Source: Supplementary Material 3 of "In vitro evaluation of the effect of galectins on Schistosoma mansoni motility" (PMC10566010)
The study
The authors add recombinant mouse galectin-1, 2 or 3 (sugar-binding proteins, 10 µM), or the antischistosomal drug praziquantel (10 or 100 µM), to adult S. mansoni kept in culture, and examine the worms under a stereomicroscope. PBS is the vehicle control for galectins and DMSO for praziquantel.

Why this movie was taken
It is one of seven videos apparently covering the seven conditions. The file has no descriptive caption or label; from file order and the frames it is most likely the praziquantel reference treatment, probably 100 µM, but condition and dose are not certain. Adult worms (Puerto Rican strain) were collected from mice about eight weeks after infection, and one male-female pair was placed per well of a 24-well plate in serum-free RPMI-1640. Filming followed 24 h at 37 °C, 5% CO2. Single-panel transmitted-light colour view, no fluorescent marker; worms look dark on a pale background. 448 frames; frame interval and scale not given.

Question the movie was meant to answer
What do the posture and motility of the worms look like after 24 h of this treatment?

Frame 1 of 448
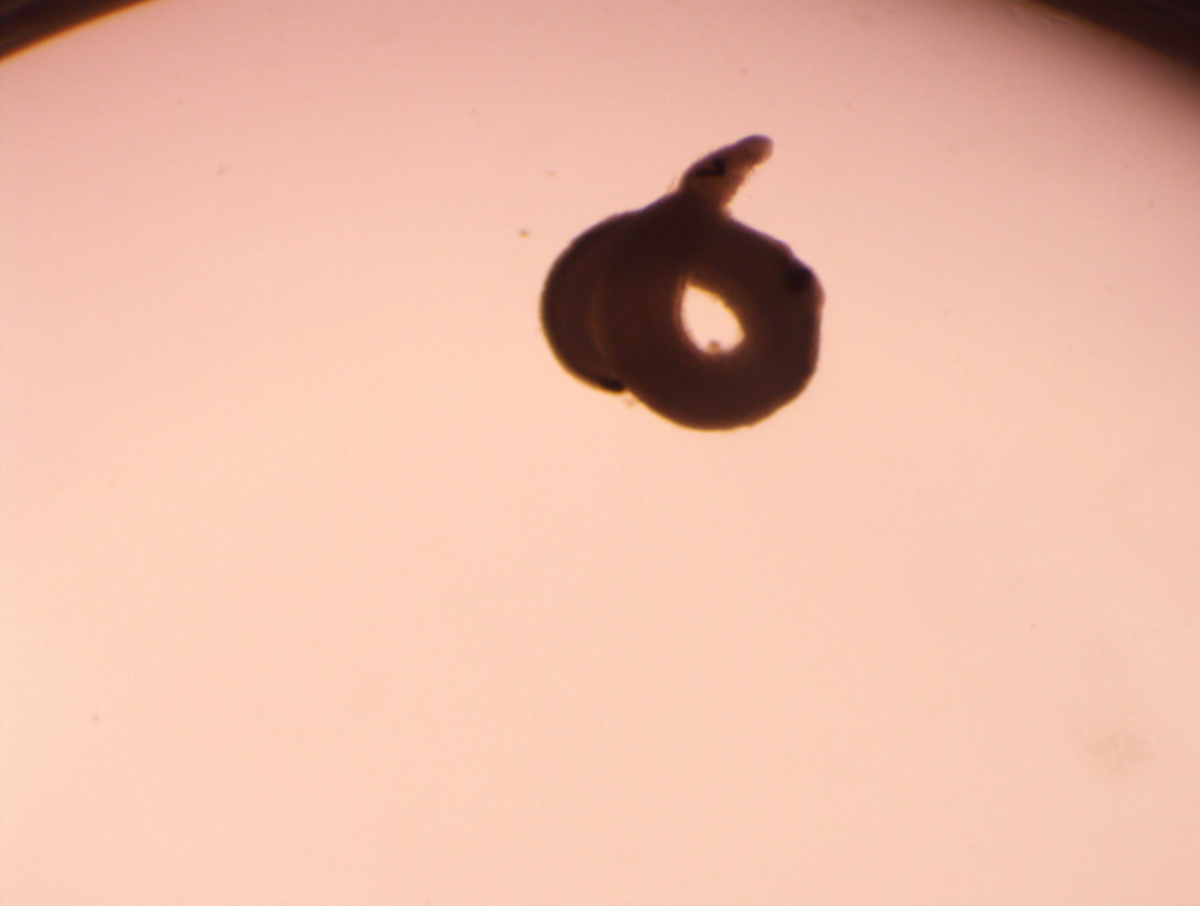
A pair of adult Schistosoma mansoni should occupy this well. The male is a thick muscular worm that curls its body edges into a gynaecophoric canal around the slender female. Circular and longitudinal muscle under a living syncytial skin, the tegument, lengthens and bends the body, and two anterior suckers grip the host vein; healthy pairs in culture typically stretch and writhe. The experiment asks what 24 h of treatment, most likely praziquantel, has done to that machinery. In other work, praziquantel opens the worm's TRPM_PZQ channel, calcium enters and the worm goes into spastic paralysis with tegument damage (PMC6901322); recordings in live worms found the drug-evoked current in nerve tissue rather than in muscle (PMC11732042), so part of the contraction may be driven through the nerves.

Here the worm tissue is bent into a compact, opaque ring with a second overlapping arc, leaving one short, tapered end free. The coil shows strong bending, but not that the body has shortened, and one frame cannot separate sustained contracture from a passing coil. The free end is thinner and more translucent, with dark material inside that is probably haemozoin, the pigment left from digested blood. Since the blind-ending gut runs most of the body's length, that pigment does not tell whether this end is head or tail. I cannot separate male from female: the second arc could be the partner or another turn of the same body, and a female could also lie hidden in the male's canal. The tegument's condition is not resolved, and motility must be judged from later frames.

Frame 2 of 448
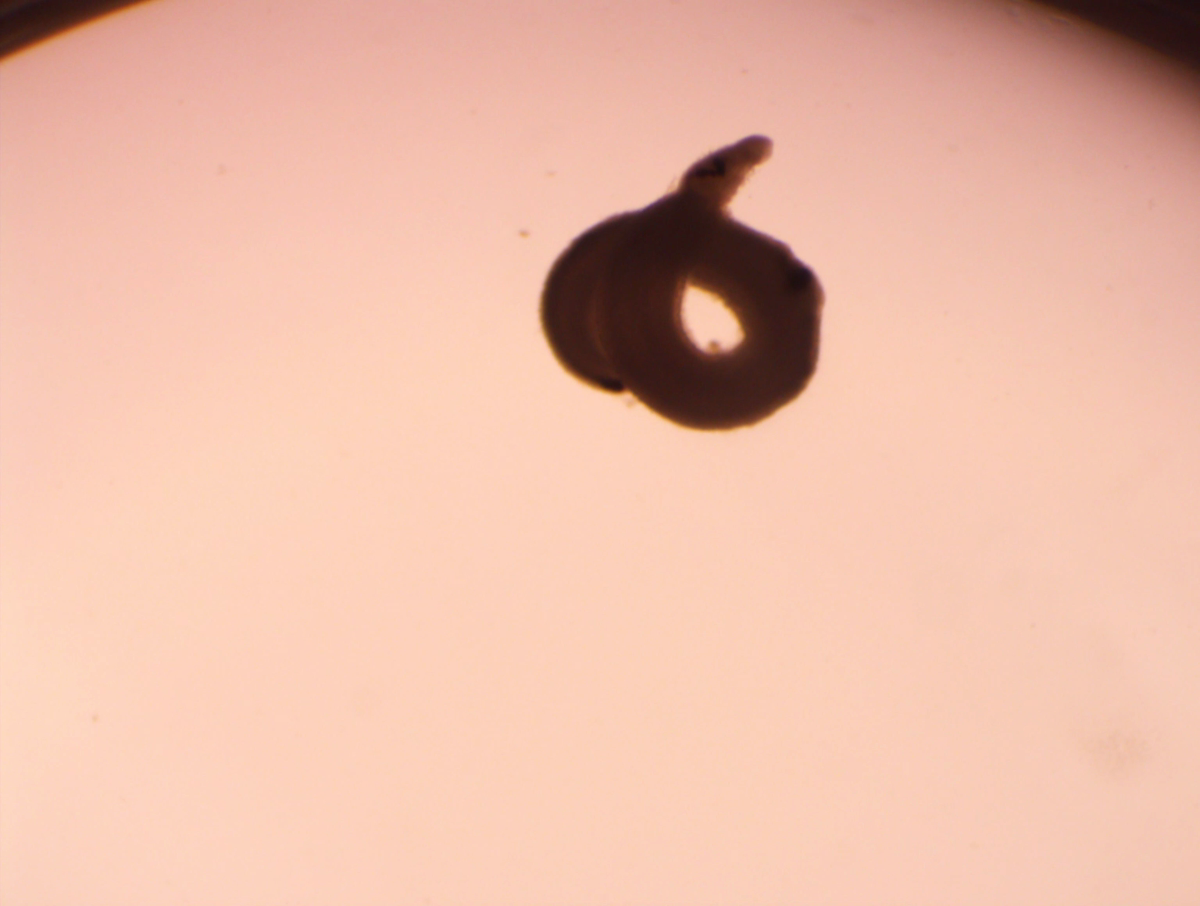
The worm holds its coil over this single-frame step: the ring, the overlapping arc and the tapered free end all keep their outlines, and the gap in the ring neither opens nor tightens. The body-wall muscle therefore produced no resolvable bend or stretch. Because the frame interval is unknown and probably short, a live worm pausing between movements would look the same, so this does not yet favour sustained contracture over a resting coil.

The dark material in the free end, probably haemozoin in the gut, looks marginally different in shape. Gut muscle can shift such pigment even when the body is still, but this difference is no larger than frame-to-frame image variation, so I do not count it as peristalsis. The more telling test will be whether the free end, the part least constrained by the coil, bends or extends over many frames.

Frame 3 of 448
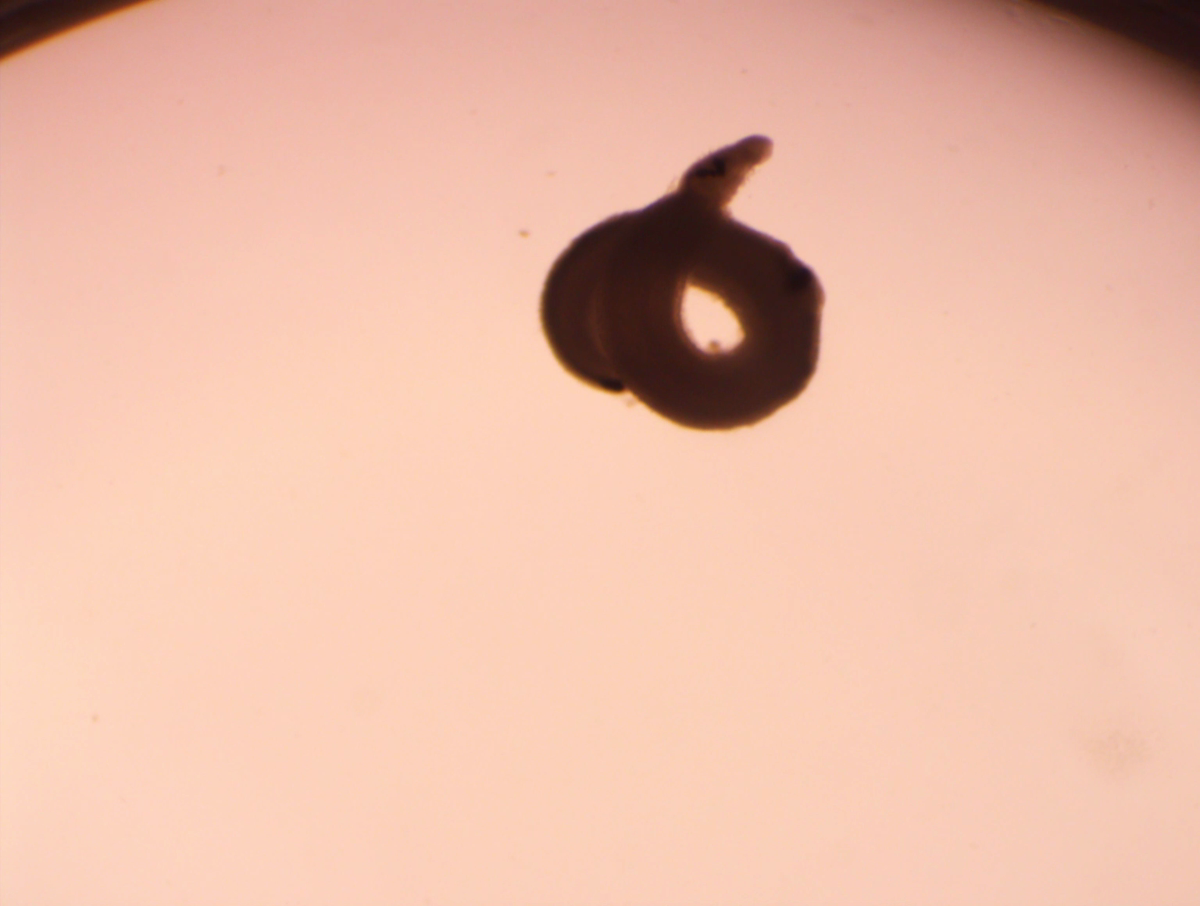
The worm still holds its coil: over this second single-frame step neither the ring nor the overlapping arc shifts, and the tapered free end, which has the most freedom to move, does not bend, lengthen or retract. The body-wall muscle is therefore holding or resting in one posture, with no wave of shortening passing along it. Three consecutive frames probably cover too little time to tell a drug-locked contracture from a pause, and a dead, stiffened worm would look the same.

The pigment in the free end again differs only at the level of image flicker, so there is still no evidence of gut contraction.

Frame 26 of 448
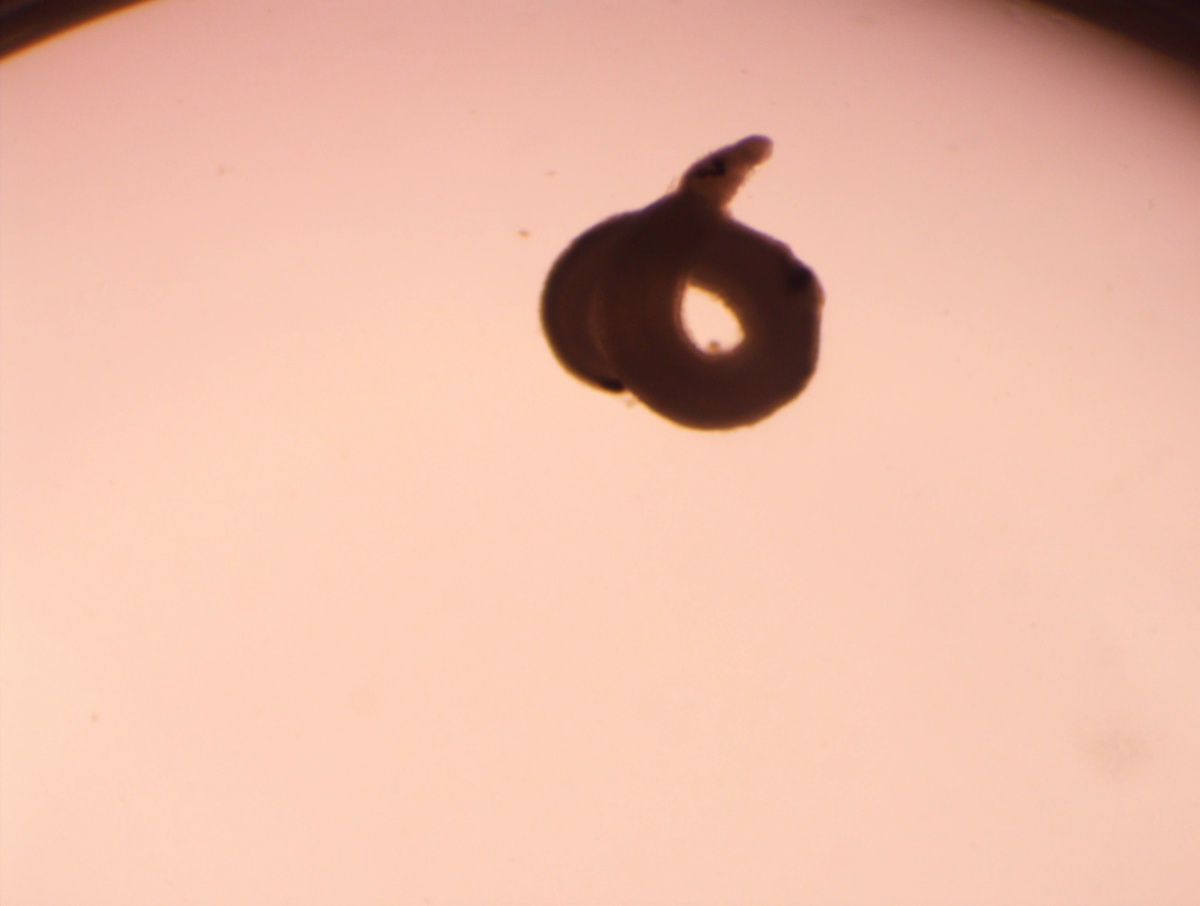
The worm stays still in its coil through these 23 frames. The ring and overlapping arc keep their outlines, and the free end neither bends nor probes. No brief twitch that relaxes again shows up within the interval either. A small particle in the ring's gap also stays put, but it touches the tissue at the gap's edge and may be stuck to it or to the plastic, so it says little about whether the body wall stirs the medium.

This stillness weakens the idea of a momentary pause a little more than the single-frame steps did, but at ordinary video rates the stretch would last only about a second, and the true interval is unknown. The probable haemozoin in the free end keeps its shape, giving no sign of gut contraction. If this is the praziquantel well, sustained calcium-driven contracture would explain both the tight coil and the lack of movement. Death in a contracted posture would look the same, and a longer rest is still possible.

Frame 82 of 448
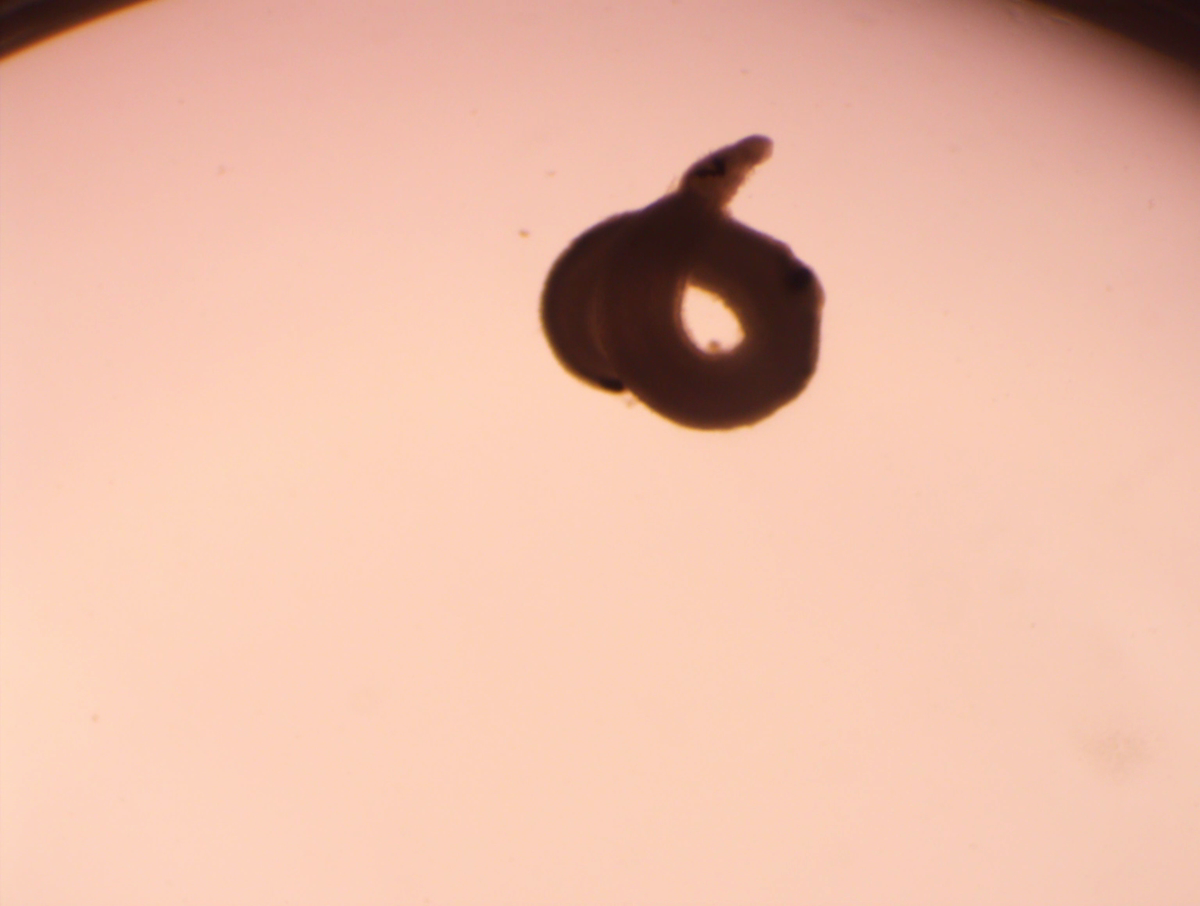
The worm stays immobile and coiled across another 56 frames. The ring neither tightens nor opens, the free end does not sweep or retract, and no twitch starts and relaxes. The probable haemozoin keeps its place, so neither body-wall nor gut muscle is producing resolvable movement.

Healthy adults in culture usually shift some part of the body within seconds, so a rest becomes less likely as the stillness lengthens, though without a frame interval I cannot say how much. If this is praziquantel, muscle held short by calcium entry would keep this posture without any cycle of relaxation. A dead worm stiffened in the same coil would also fit, and stillness alone will not separate them. Even a faint flicker of the suckers or gut would show life, but at this resolution very small movements could be missed.

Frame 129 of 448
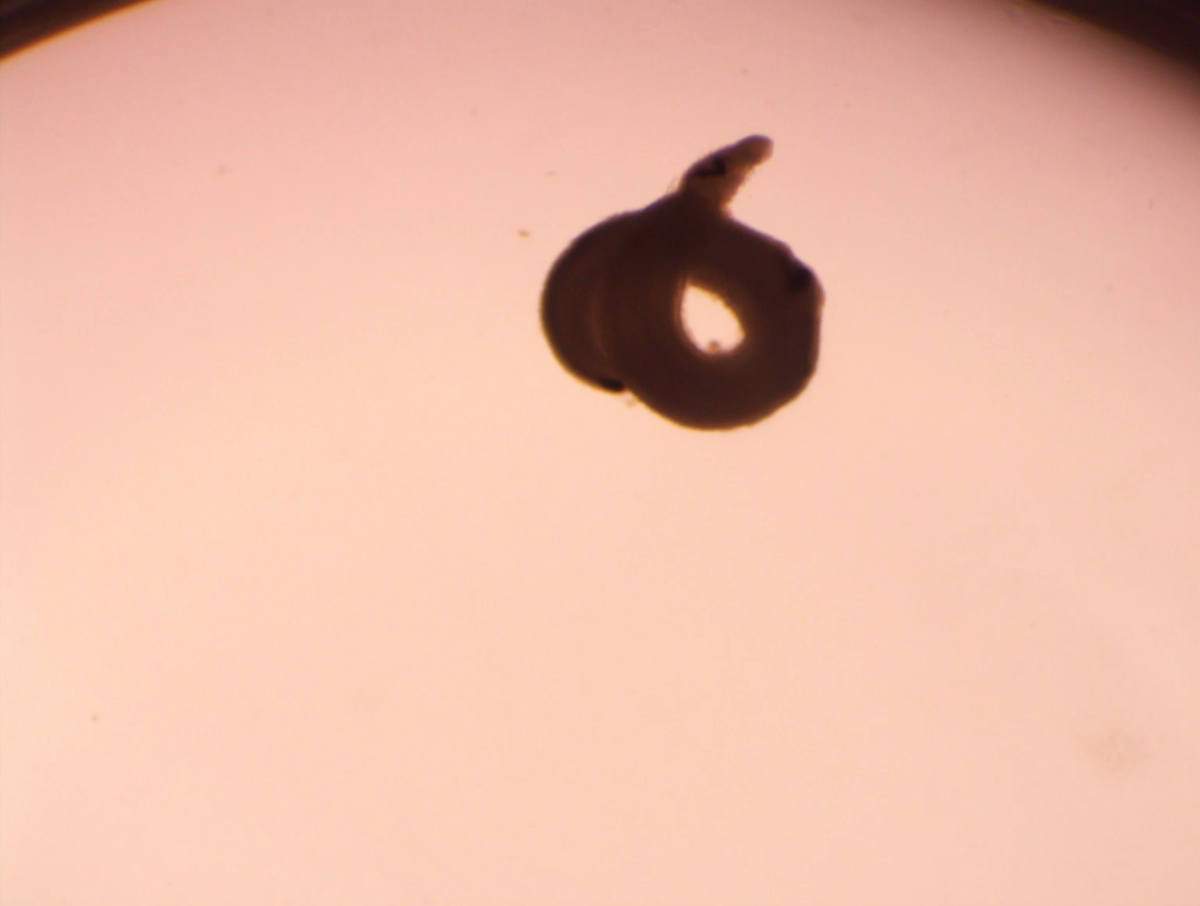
The worm remains fixed in its coil for another 47 frames, so its body-wall muscle has produced no resolvable bend, stretch or twitch through more than the first quarter of the movie. The ring's gap keeps the same shape and the free end holds its angle and length. The pigment inside it, probably haemozoin, varies only as much as neighbouring frames flicker, so gut contraction remains undetected.

The coil shows neither slow loosening nor further tightening. A muscle held short by calcium, as expected if this is praziquantel, could have reached its final length well before filming began at 24 h, and would then show no more shortening. A worm that died contracted would look the same, and without a frame interval a long rest is less likely but not excluded.

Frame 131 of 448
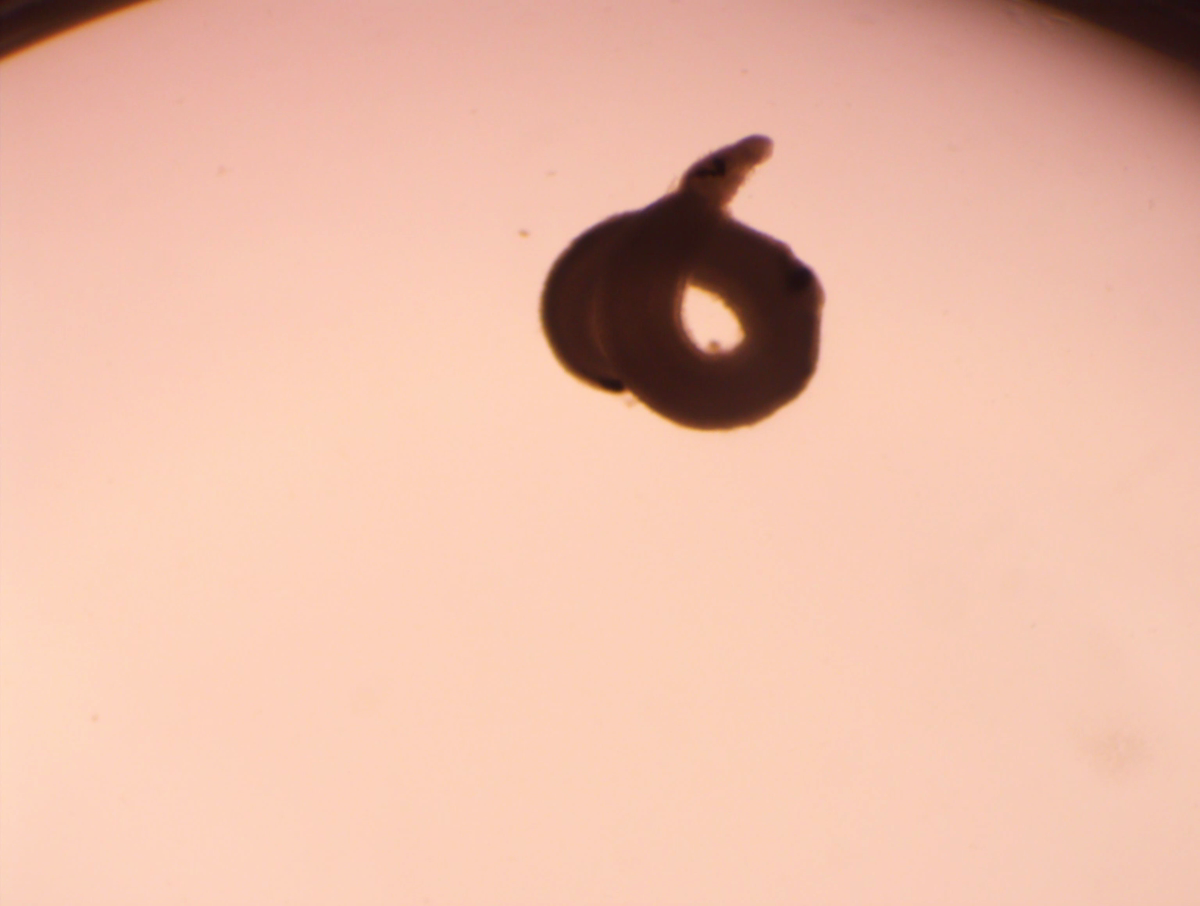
The worm stays fixed in its coil over these two frames: the ring, the overlapping arc and the free end keep their positions, so the body-wall muscle neither shortens further nor relaxes. The pigment in the free end, probably haemozoin, looks slightly more compact, but its margin has blurred and sharpened like this between neighbouring frames before, and the gut around it shows no travelling constriction. I therefore still cannot claim gut contraction.

So short a step adds almost nothing to the case for a lasting contracture over death in the same posture. It rules out only a visible jerk within these frames, and leaves the earlier reading of a motionless, tightly coiled worm unchanged.

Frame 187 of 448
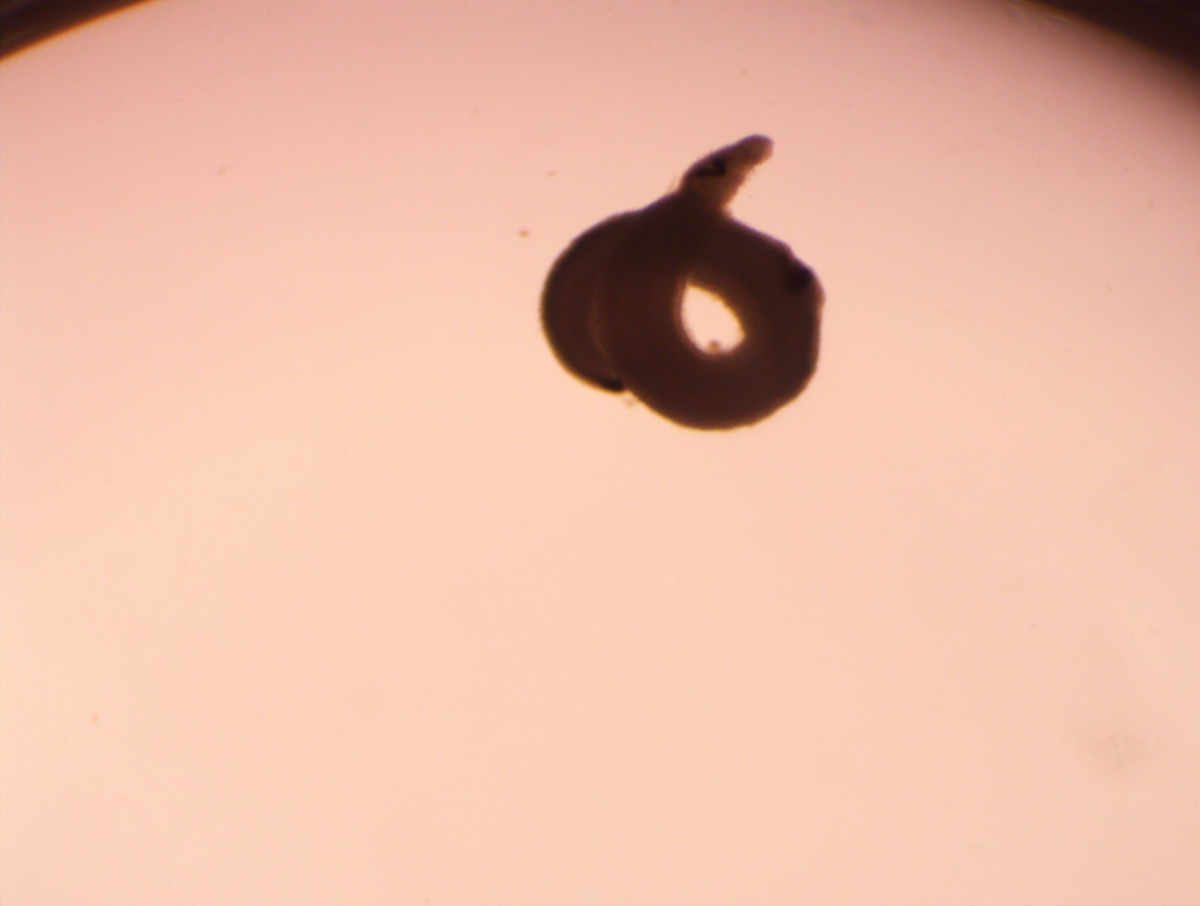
The worm stays still in its coil for another 56 frames, to beyond two-fifths of the movie, with no bend, twitch or slow relaxation of the body wall. The free end holds its angle and length, the ring's gap stays the same size, and the probable haemozoin keeps its place, so neither body-wall nor gut muscle shows resolvable work.

The small bump with a dark spot on the ring's outer side also neither swells nor retracts, and a second dark patch at the end of the overlapping arc holds its outline too. The bump could be a tegument bulge, a fold or a body end pressed against the coil; both dark areas could be gut pigment. The free end has a slightly ragged margin, which might be tegument damage or the male's normal tubercles, and this resolution cannot decide. If this is praziquantel, steady contracture remains a simple reading, but death in this posture also fits, and the continued stillness cannot tell them apart.

